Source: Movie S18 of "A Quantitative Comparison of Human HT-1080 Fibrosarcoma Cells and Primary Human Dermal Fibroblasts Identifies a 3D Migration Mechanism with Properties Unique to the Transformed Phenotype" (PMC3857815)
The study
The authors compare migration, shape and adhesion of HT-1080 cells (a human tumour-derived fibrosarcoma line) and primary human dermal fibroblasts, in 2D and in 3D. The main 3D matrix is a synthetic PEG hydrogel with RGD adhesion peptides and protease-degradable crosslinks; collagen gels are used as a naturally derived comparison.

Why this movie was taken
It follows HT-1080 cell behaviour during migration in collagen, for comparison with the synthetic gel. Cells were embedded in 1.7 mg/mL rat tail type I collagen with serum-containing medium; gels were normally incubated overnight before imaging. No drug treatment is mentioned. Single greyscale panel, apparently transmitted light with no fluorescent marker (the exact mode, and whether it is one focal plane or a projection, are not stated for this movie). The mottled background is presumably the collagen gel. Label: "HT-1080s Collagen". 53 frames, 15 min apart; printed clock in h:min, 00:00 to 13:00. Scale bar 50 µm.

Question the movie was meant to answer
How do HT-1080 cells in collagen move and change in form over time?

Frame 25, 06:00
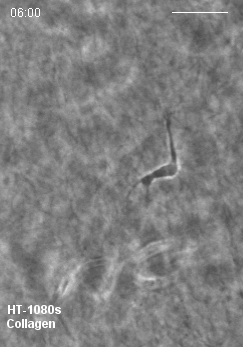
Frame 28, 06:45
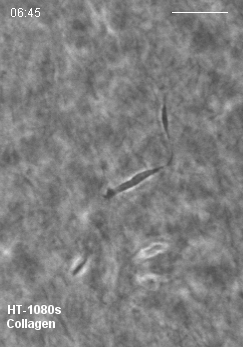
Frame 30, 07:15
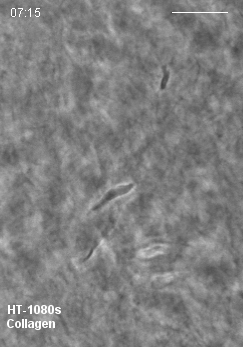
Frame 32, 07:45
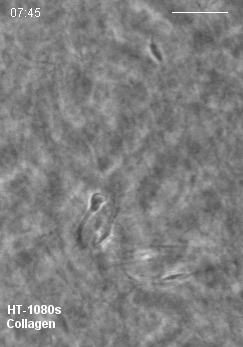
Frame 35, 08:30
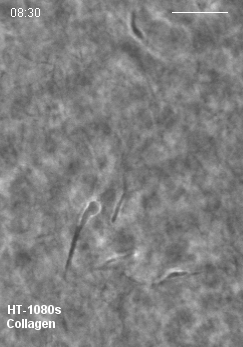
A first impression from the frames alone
The cell may be cut by draping over a fixed obstacle rather than torn by opposed pulling. In the frames, the elbow of the L stays at nearly the same place in the gel from about 06:00 to 06:45 while cell contents move away on both sides, and the break forms close to that elbow. At the second split the two arms are almost parallel, only about 15-20 µm apart, and the body sits in the crotch before separating. Parallel arms give little opposing force across the neck, so the notes' tug-of-war explanation is weak here. A taut fibril or bundle at the bend could act as a wedge as each arm hauls contents past it (inference). If so, matrix architecture would help decide whether a forked cell resolves or splits.

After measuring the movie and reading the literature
Forked tumour cells split; an obstacle is unproven
In a collagen gel, bent or forked tumour cells divide into two moving pieces twice in one movie, but only one of the two breaks falls where the cell was bent, and the movie cannot show whether a fibre cut it.

What could not be shown comes first. No fibre was seen at either bend, but the detector barely separated visible fibres from background, so that result has no weight. Traction at the arm tips never exceeded the null (0 of 20 tip-steps). Gel recoil was not specific: in split 1, 5 of 18 box-steps near the cell exceeded the null, only 2 of them at tether release; in split 2, none of 3 did at the break step. The cause of splitting is therefore untested.

What is seen: two splits, 2 of 2 without rounding beforehand. In the first, the cell forms an L. Its inner corner moves about 2.6 µm over f25-27 while the centreline vertex moves about 9.5 µm over f25-28, so 'nearly fixed' is only roughly right. Contents leave on both sides. The connection fades about 13 µm up one arm, while a bent tail stays on the other piece. This counts against cutting at the bend. The arms are 97-117° apart, so partly opposed pulling remains possible.

In the second, nearly parallel arms about 16 µm apart form a U. In the last interval the crotch moves about 1 px while the rear advances 6-7 px, and the pieces part near that point. This fits draping, but in 1 of 2 splits and one 15 min interval. Parallel arms do not rule out strong tension: a U held at its crotch behaves like a rope over a peg (inference). Obstacle and tug-of-war would then act together.

Other movies: 1 of 4 shows a fork that splits, S17 in PEG without collagen fibres. A collagen fibre is thus not required for splitting there, though uncut gel between arms could still act as an obstacle. S19 has a bent tether that drifts and smooths, and the cell does not split. Forks also resolve in S3 and S9.

The source reports the splitting, plots the second event in Fig S11H, and leaves its nature open; Figs 5, 9 and S2 add no mechanism. Kopf and colleagues already link unretracted competing protrusions to rupture into motile pieces in perturbed dendritic cells. What remains is where the break lies relative to the bend in two events.

Best reading: two competing arms, neither of which retracts (about 55%); why is unknown. A fibre as knife is about 10%. Matrix, membrane and nuclear labels with frames every minute would decide.

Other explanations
1. A specific taut fibre cuts the cell (about 10%). For: crotch stall and break near the crotch in split 2 (1 of 2). Against: split 1 faded about 13 µm from the bend; S17 splits in a PEG gel without collagen fibres (1 event). No line stood out at either site (3rd-56th percentile), but fibres visible by eye scored 2.9-4.1 against 1.5-3.2, so this null carries no weight.
2. Adhesive anchoring at the bend, no obstacle (about 15%). For: explains the held bend and the straightening equally well. Against: no specific gel recoil. Not separable from an obstacle in transmitted light.
3. Abnormal or late division, perhaps of a binucleate cell (about 15%). For: the authors leave it open for this movie; no nuclear stain; Fig S2 shows HT-1080 nuclei lying close together in collagen, though not whether in one cell. Against: no rounding before either split. It could coexist with the best explanation.
4. Overlapping cells parting, or a focus artefact (about 5%). Against: continuous body in f25-26 and f45-46; focus jump is at f43-44, before the separation.

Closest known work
Nearest opened: PMC7265309 (Kopf 2020, relevant passages). Dendritic cells given nocodazole or lacking Lfc fail to retract competing protrusions, become entangled and rupture into motile pieces, in path-choice channels and (nocodazole) collagen. Same: competing arms, then rupture. Differs: perturbed leukocytes; in the path-choice drug assay rupture was seen only in treated cells.
PMC3857815 (source, opened): the same event, no mechanism of crotch or bend.
PMC9376816 (opened, relevant passages): nuclei deform around posts and collagen fibres; lamin-null nuclei entangle. Differs: nuclei, not whole-cell splitting.
PMC10150694 and PMC2645504: search openings only.
Yount 2007, cited by the source, was not found in one search and not read.
Left as new: only the position of the bend or crotch relative to the break in these two events.

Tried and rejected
CORRECTION to my first version: I wrote that the S19 bend stays at the same place from f16 to f22. The enlargement shows otherwise: the corner drifts a few µm inward between f15 and f20 and becomes smooth, so S19 is not evidence of a fixed bend in PEG.
Also withdrawn: gel movement at tether release as evidence of coupling (5 of 18 box-steps exceed the null, 3 elsewhere).
Rejected: automatic-mask displacement map, contaminated by halos (replaced in 18); fibre detection, control too weak (34); automated S19 waist tracking, failed (28); f28 inner-corner fit (28); S17 crotch tracking, too few pixels (38); gel inside the U, no usable patch (38).

